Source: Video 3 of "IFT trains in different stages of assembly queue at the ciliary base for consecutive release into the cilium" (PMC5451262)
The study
The authors image fluorescently tagged IFT proteins in living Chlamydomonas reinhardtii, a green alga with two flagella, and use laser bleaching to study how IFT proteins are exchanged between the cell body, the pool around the flagellar basal bodies, and the flagella.

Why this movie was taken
It shows a FLIP (fluorescence loss in photobleaching) experiment on two strains side by side: NG-IFT54 (left; an IFT-B protein) and IFT43-YFP (right; an IFT-A protein), each expressed in a loss-of-function mutant that it rescues. Grey signal is the tagged protein. Focus is on the pair of basal body pools in each cell. A blinking laser hits the tip of the flagellum attached to the upper basal body of each pair (experimental), so that protein returning from that flagellum is bleached; the lower one is the unbleached-flagellum control. Flagella are out of focus and the laser spot is outside the field. TIRF microscope, beam angled for deeper illumination; 10 fps, played at 3x speed; timer mm:ss, 00:00 to 00:29. No scale given.

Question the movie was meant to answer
Does bleaching at the flagellar tip change the signal of the attached basal body pool relative to the control pool, and is this the same for the two proteins?

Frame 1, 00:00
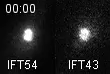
Each *Chlamydomonas* cell anchors its two flagella on a pair of basal bodies, around which IFT proteins gather before entering the flagella. From these pools, IFT-A (including IFT43) and IFT-B (including IFT54) assemble into trains. Kinesin-2 carries the trains to the flagellar tip, where they are remodelled, and IFT dynein brings them back. In other *Chlamydomonas* work, trains move outward at about 2 µm/s, rest about 3 s at the tip and return at about 3 µm/s (PMC5662288). A round trip in a full-length flagellum (10–12 µm) therefore takes roughly 12 s, so 29 s allows about two rounds of traffic.

The laser makes the experimental flagellum's tip a place where tagged protein goes dark. If returning protein re-enters its own basal body pool, that pool should dim ahead of its partner. If it disperses into the cell body or is shared between the basal bodies, both pools should change alike. Replacement by unbleached cell-body protein could also hide any return.

At the start, both proteins are concentrated at the basal bodies, well above the faint surrounding cell-body signal. The two IFT54 pools nearly merge into one bilobed mass, and the IFT43 pools form a grainier patch; in neither cell is the experimental pool clearly dimmer than its control. The display looks saturated, especially for IFT54, so a small early loss could go unseen.

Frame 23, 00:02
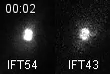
Both basal body pools still hold their tagged protein in both cells, with no loss yet on the experimental side. IFT54 remains one saturated, two-lobed mass. The IFT43 patch looks slightly smaller and grainier, but the change is no larger than its flicker between neighbouring frames and does not favour the experimental pool.

A delay like this is expected. Retrograde trains in other *Chlamydomonas* work move at about 3 µm/s (PMC5662288), so protein bleached at the tip of a full-length flagellum (10–12 µm) needs some 3–4 s to reach the base, plus any dwell during remodelling. Most protein returning now probably left the tip before it could be bleached, and the first dark arrivals would be diluted in a large pool.

Just before 00:02 both fields, background included, briefly brighten and then recover, strongly around IFT43 and weakly around IFT54. This is probably stray light from the laser pulses rather than protein entering the pools.

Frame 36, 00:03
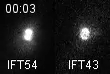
The IFT54 pools still hold steady, even though the first protein bleached at the tip could be reaching the base about now. The waist between the two pools shows a little more clearly and the saturated area shrinks slightly in both lobes, the control included, so the display may be only just below saturation. This does not single out the experimental pool.

The IFT43 patch begins to fade slightly, and the fading shows first in its control half, while the experimental half stays near saturation. A loss that spares the experimental side cannot be dark protein collecting there; bleaching by the imaging light is the likelier cause, although clipping would hide a similar small loss in the brighter half. For either protein, any dark arrivals are probably still a small fraction of the pool, so a few seconds of bleaching cannot yet separate return to the same pool from dispersal.

The IFT43 field brightens again, background included, and the IFT54 background lifts slightly. This recurrence fits stray light from the blinking laser, not recruitment of IFT protein.

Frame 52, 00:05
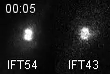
The basal body pools still hold most of their tagged protein in both cells, and neither cell shows a loss on the experimental side. In the IFT54 cell, the waist between the pools is easier to see and the surrounding cell-body haze becomes a little weaker. The two lobes stay equal and near saturation, so the clearer waist reflects a slight loss shared by both pools. General bleaching by the imaging light could explain that and the weaker haze.

The IFT43 patch continues to fade a little in both halves, with the experimental half remaining the brighter one. Its individual dark grains shift from moment to moment, so they are noise, but the slow fading beneath them is real and again probably comes from the imaging light.

By now, roughly one retrograde trip's worth of bleached protein could have arrived. The lack of a one-sided drop probably means that it is still diluted by protein already stored at the base or supplied by the cell body.

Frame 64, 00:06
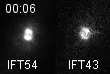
The IFT54 pools become easier to tell apart, but they do not yet differ in brightness. Grey shows at the waist between the two basal bodies in some frames, while both lobes remain near saturation and equal to within flicker. A small drop in both pools, bringing the display just below saturation, opens the waist in this way, so it is not evidence that dark IFT54 has returned to one side. Imaging bleaching is a sufficient cause; dark protein may be arriving, but saturation would hide a small amount.

The IFT43 pools show no loss on the experimental side either: dark grains are spread through the whole patch and keep moving, and the experimental half is slightly the brighter. With its two pools poorly resolved in any one frame, this cell cannot yet show whether IFT-A behaves differently. Its one strong whole-field brightening reversed at once, again fitting stray laser light, and left no lasting loss at the base.

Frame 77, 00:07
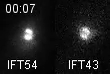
The IFT54 pools are now more clearly resolved as two, and the experimental one is very slightly dimmer than its control through nearly all of this interval, by only about 2%. A grey cleft separates them through the later part of this second, although they still looked merged shortly before. This is the first consistent asymmetry, and it modestly favours IFT54 coming back to its own basal body: dark protein from the tip would replace bright protein leaving on new trains, so the pool would lose signal gradually. It also appears at about the time expected for a tip dwell plus a return trip. Both cores remain near saturation, so the true difference may be larger than the display shows, and some shared loss, through exchange between the pools or imaging bleaching, is still possible.

The IFT43 patch is greyer than at the start, but the loss is spread over both halves and the experimental half is, if anything, the brighter. IFT43 therefore shows no preference for the experimental side yet, though its poorly separated pools could hide a small one. Its field flashed again and recovered immediately, with no lasting change at the base.

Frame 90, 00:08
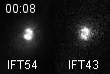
The experimental IFT54 pool now begins to lose signal steadily, as expected if protein bleached at the tip is building up at its own basal body. It starts the interval level with its control, falls a little with each unlit frame, and ends about 5% dimmer on this nearly saturated display, grey in its lower part, while the control lobe stays full. The lobes look merged early in 00:08 only because stray laser light fills both, so the difference is growing rather than coming and going. The onset, about 8 s into the movie, leaves time for protein to be bleached, return along the flagellum and dilute a pool that still contains a bright reserve.

The IFT43 pool has a greyer interior in most of this second, with both ends still bright and the experimental end at least as bright as the control. The grey is probably the gap between two poorly resolved pools showing as both dim slightly; it does not show loss on the experimental side. A difference between IFT-A and IFT-B is suggested, but cannot yet be claimed.

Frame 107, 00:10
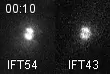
The experimental IFT54 pool continues to fall behind its control: it dims gradually through 00:09 and 00:10, to roughly 10% below a control that stays full. The fuller lobes at the end of the interval are not recovery, because the whole IFT54 field, background included, brightens with them, probably from stray light. A gradual decline would fit a pool that receives dark protein train by train while still holding bright protein, perhaps with some fresh supply from the cell body. Because only the pool attached to the bleached flagellum is falling, return to the same basal body is now the favoured reading, though still unproven.

The IFT43 pool looks somewhat less filled between laser flashes than early on, with grey grains through both halves and the experimental end still at least as bright as the control. If real, this shared loss could come from IFT43 mixing between basal bodies or from imaging bleaching. The strong flash at 00:09 again leaves no lasting one-sided change.

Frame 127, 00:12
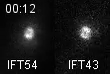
The experimental IFT54 pool loses signal faster now than at any time so far, and its control starts to dim as well. The experimental lobe is already the greyer one in the unlit frames of early 00:11, and by 00:12 it is grey across its core while the control keeps a bright, smaller centre. The lobes look alike only when stray laser light fills them. This strengthens the reading that IFT54 bleached at the tip returns to its own basal body and stays there long enough to dilute the pool, as bright protein leaves on new trains. The control's smaller loss shows that something is also shared, probably imaging bleaching, since the haze around the pools is fading too, or some exchange of dark IFT54 between the pools.

The IFT43 pools recover from another whole-field flash with the experimental end slightly brighter, and their grains still shift. A difference between the proteins is beginning to appear, though noise and poorly separated pools could still hide a modest one-sided IFT43 loss.

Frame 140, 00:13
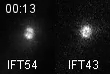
The experimental IFT54 pool remains depleted relative to its control in every unlit frame of this interval, as expected if its basal body keeps receiving dark protein from the tip while bright protein leaves on new trains. The deficit is about a fifth, and its core is grey before and after the laser flash at 00:13. At the end, the control core also greys and a cleft makes the lobes look more alike, but the experimental one is still the dimmer. The control is itself drifting down slowly, so a shared loss, from exchange between the pools or imaging bleaching, is being added to the one-sided one.

The IFT43 pools return from the flash with their experimental end slightly brighter than the control end, and the grey grains near the middle keep shifting. Any IFT43 returning from the bleached flagellum is therefore not visibly depleting its own pool; it may be shared between basal bodies, dispersed into the cell body or diluted by a larger reserve.

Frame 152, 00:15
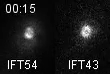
The experimental IFT54 pool drops further behind its control. The gap is present in the unlit frames of early 00:14, is partly masked when stray light fills both lobes, and then widens, leaving the experimental lobe greyer and narrower beside a control that keeps a brighter core. This fits dark IFT54 continuing to reach its own basal body as bright protein leaves on new trains. The control core has also shrunk and greyed since the start, so a slower shared loss is now clear. Exchange between the pools, dark protein passing through the cell body, or imaging bleaching could cause it; fading of the surrounding haze makes imaging bleaching at least part of the answer.

The IFT43 pools emerge from another flash with the experimental end still bright. The dark grains move from one part of the patch to another and, at 00:15, lie nearer the control side, so they show no preferential loss. The contrast between the proteins therefore holds, although IFT43's unresolved pools still limit it.

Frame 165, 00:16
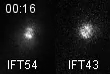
The experimental IFT54 pool stays depleted through the whole interval, now at about 60% of its control once the surrounding haze is allowed for. Its lobe is grey while the control keeps a near-saturated core and is slightly brighter than at 00:15. The difference survives a brief wash of stray light late in 00:15. This is the one-sided loss expected if IFT54 bleached at the tip keeps returning to its own basal body and is held there for reuse faster than the two pools mix. The experimental lobe is greyer but not empty, so bright protein must remain in reserve or still be arriving, probably from the cell body. The control core remains smaller than at the start, so the slower shared loss still applies.

The IFT43 patch is greyer by 00:16, but it also spreads, and its summed signal does not fall. A slight loss of focus therefore explains the change better than protein leaving the pools. Its two ends stay about equally bright, so IFT43 still shows no loss specific to the experimental side.

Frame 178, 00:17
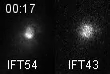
The experimental IFT54 pool remains depleted beside a bright control, so the asymmetry is sustained. Its lobe is grey in every frame and by 00:17 tapers away from the control, which keeps its near-saturated core. If imaging light alone were bleaching the protein, both pools should fade together, so the one-sided loss favours dark IFT54 returning from the tip to its own basal body. The decline is slower than before, at a little over half the control's signal above the haze. Probably bright IFT54 still arrives from the cell body, or part of the pool turns over slowly, though noise could mask a further decline.

The IFT43 patch, after another whole-field flash, is greyer than at 00:16, but across both halves, and its bright grains keep shifting without favouring the control end. The patch is also broader while its summed signal is maintained, so much of the greying is probably a slight loss of focus. IFT43 therefore still shows at most a shared loss, as expected if it mixes between basal bodies or through the cell body, or if imaging light bleaches it.

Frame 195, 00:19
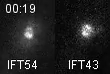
The experimental IFT54 pool stays depleted and changes little, so dark protein arriving from the tip still appears to be kept mainly at its own basal body. Its lobe is grey through 00:18 while the control stays brighter. The contrast narrows at 00:19, but the background lifts in that frame, so stray light, not fresh IFT54, probably fills the experimental lobe. The control's bright core becomes smaller in the later unlit frames, which could be shared loss, from exchange or imaging bleaching, or ordinary variation as trains leave and arrive.

The IFT43 patch, after another whole-field flash, ends with a bright spot at each end and a greyer middle. These are probably the two pools showing separately, and they are about equally bright, which is good evidence that IFT43 is not lost preferentially on the experimental side. Grain patterns still change between frames, and the patch has been slightly blurred, so a small difference could be missed. Equal pools would fit IFT43 mixing between basal bodies, dispersing into the cell body, or return diluted by a large reserve.

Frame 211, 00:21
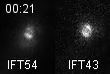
The control IFT54 pool dims sharply between 00:19 and 00:20, while the already depleted experimental pool dims only a little more. Both lobes are grey for about a second around 00:20–00:21, with the control still the brighter, so the absolute contrast narrows even though the experimental pool has not recovered. A sudden drop in the control is hard to explain by imaging bleaching, which is slow. The lobe does not broaden as it dims, so it does not look like defocus. Bright trains leaving the control pool are a likely cause: in other recordings from this study, unbleached IFT54 pools fluctuate by a similar amount as trains exit and arrive. Dark IFT54 leaking across from the partner pool would be the alternative.

The IFT43 patch sharpens again and repeatedly shows a bright area at each end with a greyer middle between flashes, which makes two separate, similarly bright pools more likely than noise alone. At 00:21 the brightest grains even lie on the experimental side. IFT43 therefore still shows no preferential loss there, consistent with returning protein being shared, dispersed or diluted by a larger reserve.

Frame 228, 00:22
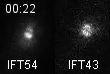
The control IFT54 pool refills while the experimental pool stays depleted, giving the clearest contrast so far between the two basal bodies. During 00:21 the control climbs back to near its brightness before the dip, and by 00:22 it is a compact, near-saturated core beneath a small, dim experimental cap. The cap stays grey throughout, even during a brief lift in background late in 00:21. The control's recovery shows that its dip was not bleached protein accumulating there; bright trains arriving, or bright IFT54 recruited from the cell body, could restore it. If IFT54 mixed quickly between the basal bodies, the control should have followed its partner down. Dark IFT54 from the tip therefore probably stays mostly at its own basal body, where it can be reused in new trains.

The IFT43 patch, after another whole-field flash, ends slightly greyer across both halves. Its experimental end is the brighter one shortly before 00:22 and the control end slightly so at 00:22, so neither is preferentially lost. Mixing between basal bodies, dilution by a large reserve or imaging bleaching all remain possible.

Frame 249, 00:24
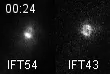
The control IFT54 pool brightens further through 00:23 and early 00:24 while the experimental pool stays a grey cap, so the contrast is now stronger than at 00:22. The cap sits at about 40% of its control above the haze, and stray light that briefly lifts the whole field during 00:24 does not remove the difference. The cap has not dimmed clearly further, so the pool may be near a balance: dark IFT54 arrives from the tip, while some bright protein remains or is still supplied, probably from the cell body. The control's gain argues that it still receives bright IFT54 and that little bleached protein crosses to it on this timescale, although saturation could hide a small loss.

In the IFT43 patch, the control end is slightly brighter in most unlit frames, by roughly 5%, the first lean that way. It is no larger than the lean toward the experimental end seen earlier, and single frames still go either way, so this is not yet a one-sided loss. Sharing between basal bodies, dispersal or a large diluting reserve still fits.

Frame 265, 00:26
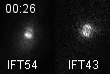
The experimental IFT54 pool stays depleted, still a grey cap beside its control, as expected if dark protein from the tip keeps cycling through its own basal body. The control pool weakens again: its core is compact and near-saturated through most of 00:25, dims quickly at the end of 00:25 and is already recovering by late 00:26. Haze beyond the control pool strengthens as the core dims, but the core does not broaden, so trains leaving that pool explain the dip better than a focus shift. Slow leakage of dark IFT54 to the partner basal body should not reverse so soon.

The slight lean of IFT43 toward its control end persists through nearly all of this interval, including after the next flash, at roughly 5–10%. It is the best candidate so far for a small loss on the experimental side, but it is far smaller than the IFT54 difference, and bright grains still appear at both ends by 00:26. IFT43 therefore remains mainly consistent with dispersal, sharing between the basal bodies or dilution by a larger reserve.

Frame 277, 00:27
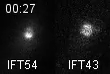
The experimental IFT54 pool stays depleted, a grey cap in every frame, while its control recovers to a compact, bright core. The control is fuller through most of this interval than at 00:26, so that weakening was a fluctuation. The haze beyond it fades as it refills. Bright IFT54 leaving on trains and then being replaced would give such a rise and fall; steady leakage of dark IFT54 to the partner would not. Dark protein from the tip therefore probably still cycles mainly through its own basal body, with the cap held near a balance by remaining or newly supplied bright protein.

The IFT43 patch briefly resolves into two similarly bright ends late in 00:26. After the next whole-field flash, its grains are spread through both halves, with the experimental end at least as bright as the control at 00:27. The slight lean toward the control is therefore gone, so IFT43 shows no lasting one-sided loss. Dispersal, sharing between basal bodies and dilution by a large reserve all remain possible.

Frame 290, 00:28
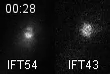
The experimental IFT54 pool is still a grey cap beside a brighter control near the end of the movie, the difference expected if dark IFT54 from the tip re-enters its own basal body pool and is kept there, available for new trains. The control holds a bright core until 00:28, then dims as haze strengthens beyond it. The same pairing at 00:26 reversed, and the core again does not broaden, so trains leaving the control pool are a likelier cause than defocus or leakage.

The IFT43 pools come out of another flash with bright grains at both ends and stay about equal, so there is no visible one-sided loss. Returning IFT43 may be shared between the pools or diluted there, but it may equally disperse into the large cell-body store, with fresh protein refilling both pools.

In these two cells, bleaching at the tip thus depletes the attached pool for IFT-B but not detectably for IFT-A. Saturation, noise and poorly resolved IFT43 pools leave the size of that difference uncertain.

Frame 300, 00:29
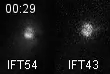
The experimental IFT54 pool stays depleted to the last frame, a diffuse grey cap at about half its control above the haze. Dark IFT54 returning from the tip therefore probably still re-enters mainly its own basal body, while remaining or newly supplied bright protein keeps the pool from emptying. The control ends in another dip: its core does not recover after 00:28, and it looks fuller in 00:29 only while stray light lifts the whole field. The gap between the pools narrows for that reason, not because the experimental pool refills. The movie stops too soon to tell whether this dip would reverse, as the earlier ones did, or is shared loss from imaging bleaching or leakage.

The IFT43 pools show similarly bright ends before and after the last whole-field flash, and finish evenly grainy with no loss on the experimental side. In these cells, IFT-B thus appears to be recycled locally, whereas returning IFT-A probably mixes into the cell body or shared pools and is replaced by bright protein. The movie cannot distinguish those routes for IFT43, or exclude a small one-sided loss.

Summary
IFT-A and IFT-B proteins gather around the two basal bodies, ride trains to the flagellar tip and return. Because the laser darkens tagged protein at one tip, each basal body pool reports where returning protein goes. At 00:00 both proteins fill their pools. The IFT54 pools stay equal until about 00:07. The experimental one then falls behind, stays below its control in every unlit frame from about 00:08, drops fastest at 00:10–00:16 and is a dim cap from about 00:20 to 00:29, without emptying. IFT54 therefore probably re-enters its own pool, mixing there with remaining or newly supplied bright protein. The IFT54 control loses less and fluctuates, dipping at about 00:20, 00:26 and 00:29; the first two dips reverse. These are probably trains leaving and arriving, since other unbleached IFT54 pools in this study vary as much. The IFT43 pools fade gradually together, by roughly 30%. The rising lower edge in the IFT43 kymograph mostly reflects drift of the whole patch, and the greying at 00:16–00:19 is partly blur. Brief whole-field flashes, about every 1.25 s in both cells, are stray laser light. IFT43 shows no lasting one-sided loss, so it probably disperses or is replaced quickly.

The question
Yes for IFT54; no detectable effect for IFT43. Bleaching at the tip lowers the attached IFT54 pool relative to its control: above the haze, it is equal at 00:00, about 0.9 of the control at 00:10, 0.6 at 00:16 and 0.4–0.5 from 00:22. Imaging bleaching should affect both pools. Stray laser light is nearly even across the field, so neither readily explains a one-sided loss; return of dark IFT54 to its own basal body fits best. The IFT43 experimental pool starts slightly brighter than its control, is slightly dimmer at 00:23–00:26, and ends about equal, so any one-sided loss is around 10% or less. The proteins therefore appear to differ. With one cell each, an initially saturated display, and noisy, poorly separated IFT43 pools, a small IFT43 loss cannot be excluded.

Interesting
1. The experimental IFT54 pool dims to a cap but does not empty (about 00:20–00:29). Bright IFT54 may keep arriving from the cell body, or some may turn over slowly. In the study's recording of a directly bleached IFT54 pool, signal returns over several seconds, which supports continuing supply. Confidence: moderate for the plateau, low for its cause. Longer FLIP with unsaturated intensities, and recovery after bleaching one pool and its flagellum, would separate these.

2. The IFT54 control dips and refills although its partner pool, almost touching it, stays dim. IFT-B may be tethered to each basal body, limiting exchange, while train departures and arrivals make the pool fluctuate. Haze beyond the control tends to rise as the core dims, which might be trains moving into its out-of-focus flagellum. Confidence: moderate for limited exchange, low for the haze. Imaging the pool and flagellum together, and bleaching one pool directly, including in a mutant with altered transition fibres, would test this.

3. The IFT43 pools fade together over 29 s, and the haze around the IFT54 pools fades too. Imaging bleaching could explain both, but dark IFT43 spreading through a shared cell-body store could add to it. Confidence: high for fading, low for its cause. Identical imaging without the tip laser, and FLIP of both proteins in one cell using different tags, would help.

